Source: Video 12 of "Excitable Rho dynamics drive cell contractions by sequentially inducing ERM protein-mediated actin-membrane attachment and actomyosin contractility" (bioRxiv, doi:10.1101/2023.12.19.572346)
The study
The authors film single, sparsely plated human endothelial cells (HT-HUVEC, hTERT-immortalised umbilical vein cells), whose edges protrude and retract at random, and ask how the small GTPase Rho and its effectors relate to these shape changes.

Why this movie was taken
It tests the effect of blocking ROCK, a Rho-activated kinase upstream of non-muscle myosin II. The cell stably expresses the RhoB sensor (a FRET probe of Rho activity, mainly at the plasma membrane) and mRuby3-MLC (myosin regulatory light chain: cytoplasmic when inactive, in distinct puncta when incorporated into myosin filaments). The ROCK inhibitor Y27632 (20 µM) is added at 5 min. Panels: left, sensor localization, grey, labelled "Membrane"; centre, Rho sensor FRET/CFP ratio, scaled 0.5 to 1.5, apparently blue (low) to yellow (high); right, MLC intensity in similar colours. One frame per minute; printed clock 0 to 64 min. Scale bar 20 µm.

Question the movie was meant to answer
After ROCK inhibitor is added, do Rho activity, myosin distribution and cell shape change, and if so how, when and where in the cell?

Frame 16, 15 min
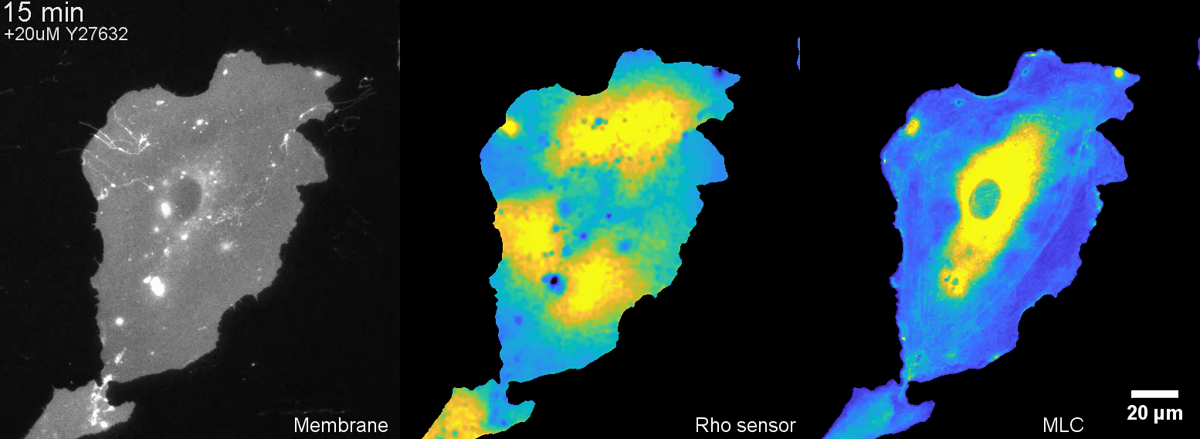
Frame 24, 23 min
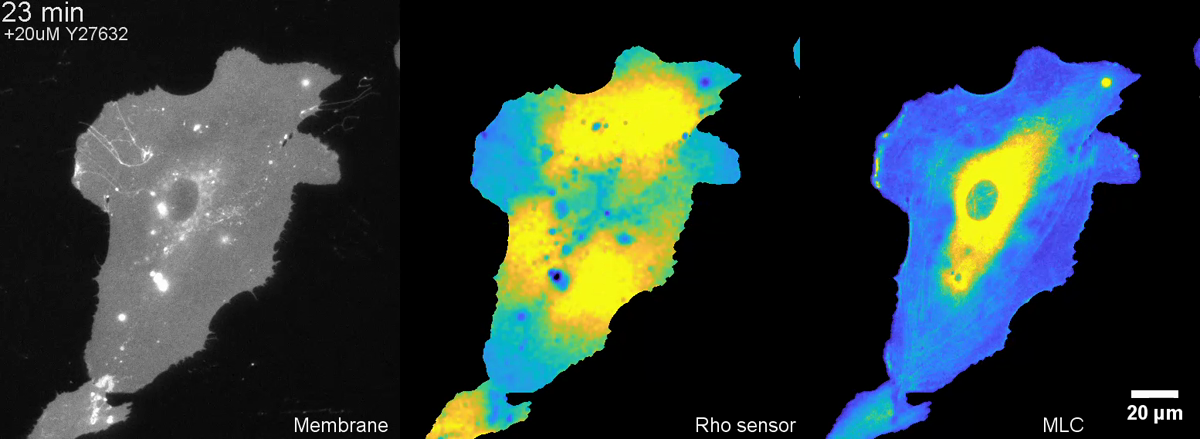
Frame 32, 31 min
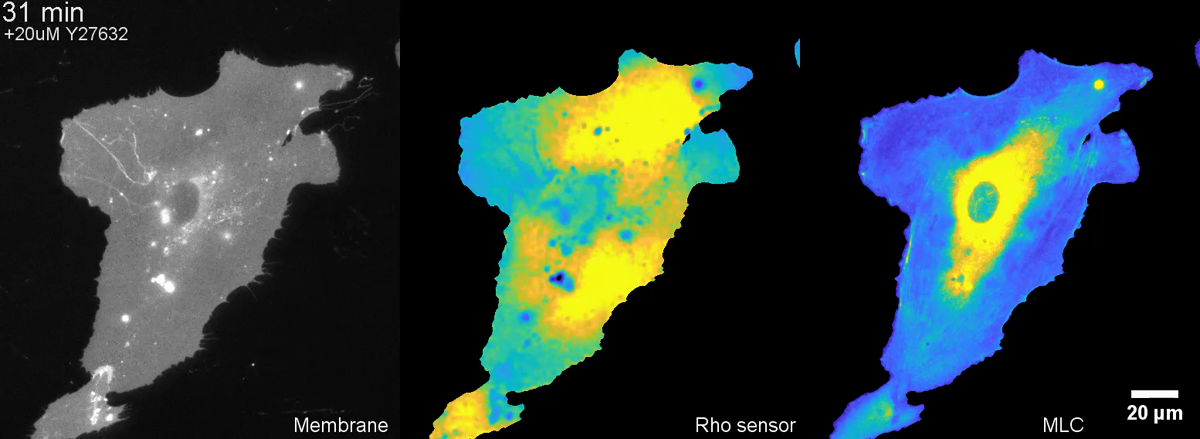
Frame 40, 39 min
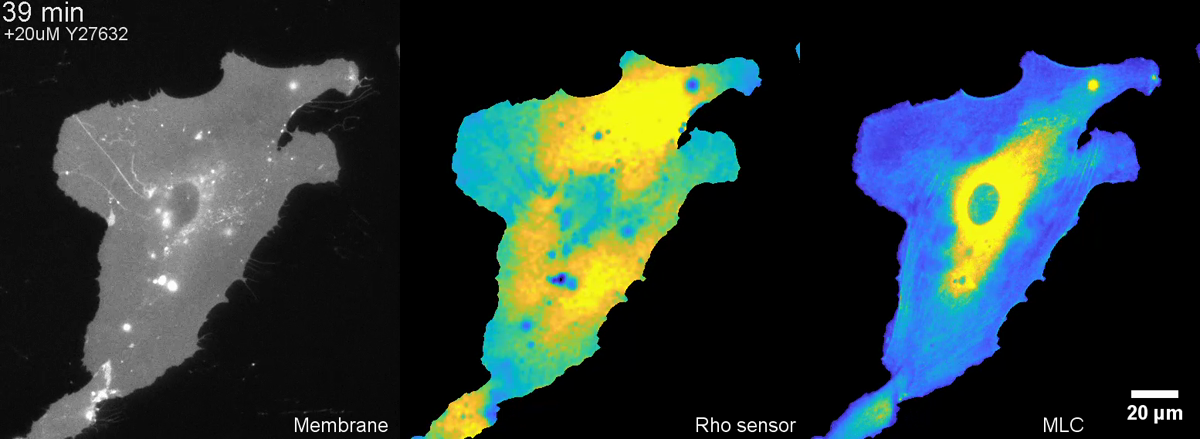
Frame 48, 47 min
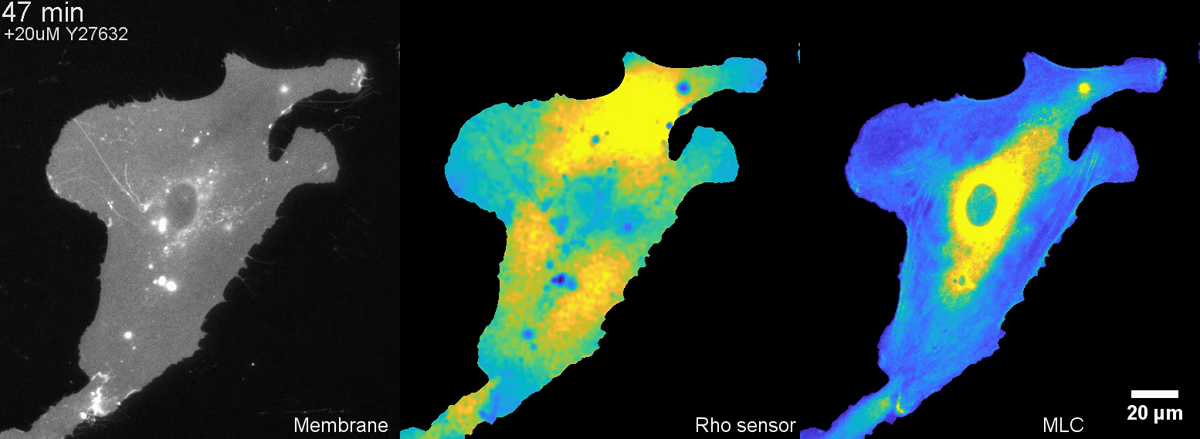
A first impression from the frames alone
Tiny see-through gaps open and close beside the cell margin, possibly transient transcellular holes. Seen: a small dark gap just inside the margin at this junction at about 20 to 21 min, and another near the same place at about 42 to 43 min. The second is dark in the Rho and MLC panels and apparently also in the membrane panel, and is gone by 45 min. The notes do not mention either gap. Established: endothelial cells with inhibited Rho signalling can open transient transcellular tunnels when contractility falls and the cell thins. Inference: these may be small, resealing openings. Equally likely, neighbouring lobes pinch shut a notch and trap a gap. Recurrence at one concave site is what makes them worth a look.

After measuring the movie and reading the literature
Small gaps reopen where two lobes meet
In one endothelial cell given a ROCK inhibitor, gaps about 1.5 micrometres wide open and reseal three times where a side lobe joins the flank; because similar gaps exist in this cell before the drug and in an untreated cell, most likely two touching edges of one cell part briefly, although true through-holes are not excluded.

What cannot be settled comes first: with one plane and one frame a minute, this movie cannot show whether a gap pierces continuous cytoplasm or separates two touching edges of the same cell. No second ROCK-inhibitor movie exists, so drug dependence is untested.

The gaps are real. Three episodes occur at the left junction, at clock 12-13, 19-23 and 40-44, up to about 3 square micrometres and down to 16% of cell brightness. They are seen in the unmasked sensor channel; the Rho and MLC panels share its mask.

At 3 of 3 sites the fixed position was filled with signal in every earlier frame, and the gap then appeared within a minute, 4-6.5 micrometres from open background. That speaks against a notch being pinched shut at that moment, which untreated Video 1 shows clearly (2 of 2 inspected events). A shallower fourth gap does fit a trapped notch.

Other results go against a simple through-hole. The first two left sites lay near the ruffled margin at clock 0-4. A right-hand site was dark and beside open background at clock 5-9, was overgrown, and reopened at 22 min before merging outward. In untreated Video 7 a gap appeared on a former fold between lobes. So all 4 sites with a usable history had been edge, notch or fold. One earlier right-hand gap, at clock 6-8, shows no such history. Of 7 gaps scored, 5 lie unusually near a bright membrane spot and 2 do not.

I therefore favour brief parting of a self-contact seam (about 55%) over a transcellular hole (about 30%). Membrane apposition is inferred, and no role for ROCK, myosin or Rho has been tested here.

The drug is not shown to matter. Right-hand gaps are present in 2 of 5 pre-drug frames, and untreated Video 7 has a higher share of detector-positive frames than this movie (57/130 against 25/65, all kinds pooled). Rho activity rises after Y27632, so the first reader's 'inhibited Rho signalling' applies only to its output through ROCK.

Figures 4 and 5, the searched text and the supplementary text do not mention such gaps. Resealing tunnels in Y27632-treated HUVEC are known (PMC8185649). What is left is their placement on former folds, in two cells. Z-stacks with a membrane dye at 5-second intervals, with and without drug, would decide.

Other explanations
1. Transcellular macroaperture (through-hole in continuous cytoplasm): about 30%, lowered from 60%. For: 3 of 3 left episodes open inside filled signal; about 2-5 min long; Y27632 induces such tunnels in HUVEC (PMC8185649). Against: fold or edge history at the sites; comparable gaps before drug in 2 of 5 frames and in untreated Video 7, so drug dependence is unsupported. Left gaps were 0 of 5 pre-drug frames, but that baseline is too short to mean anything. Rho activity rises after Y27632 (Fig. 4d), so 'inhibited Rho signalling' is imprecise; ROCK output is blocked.
2. Notch pinched shut around trapped background at the moment the gap is seen: about 7% for A-C. The test finds it in untreated Video 1 (2 of 2 events); A-C had no open background at the fixed site in earlier frames (3 of 3). It fits D.
3. Vacuole or macropinosome excluding sensor, or out-of-focus fold: about 7%; no axial data.
4. Mask or compression artefact: under 1%; present in unmasked grey over consecutive frames.

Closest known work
Nearest: PMC8185649 (opened, passages). HUVEC given 50 uM Y27632 to induce macroaperture tunnels, filmed at 5 s; WAVE enriches at closing holes. Same: cell type, drug, resealing holes. Differs: higher dose; the passages read do not treat holes at former lobe-lobe folds or before drug. Left as new here: only that placement and recurrence.
PMC10959525 (opened, passages): ExoC3 on HUVEC; RhoA inhibition favours tunnels; opening about 1.1 um2/s in controls. Differs: RhoA itself inhibited.
PMC5490010 (abstract only): actomyosin cable around tunnels.
Recalled, not found by three searches: self-contact elimination by membrane fusion in epithelial cells; the likely precedent for the preferred explanation, untested.

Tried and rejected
Detector on Rho/MLC panels: masked, replaced. First grey detector found nothing even on visible gaps: faulty, discarded; rewritten one recovers them. Notch closure at time of opening: rejected for A-C, fits D. Drug dependence: not supported. Transcellular holes as first choice: withdrawn after the site histories. Drift and duplicates: rejected. MLC dimness before opening: darker than lobe for A and C, not B (2 of 3); colour-mapped, so not relied on. Pooled detector counts mix notches and noise; given only because they go against a drug effect.

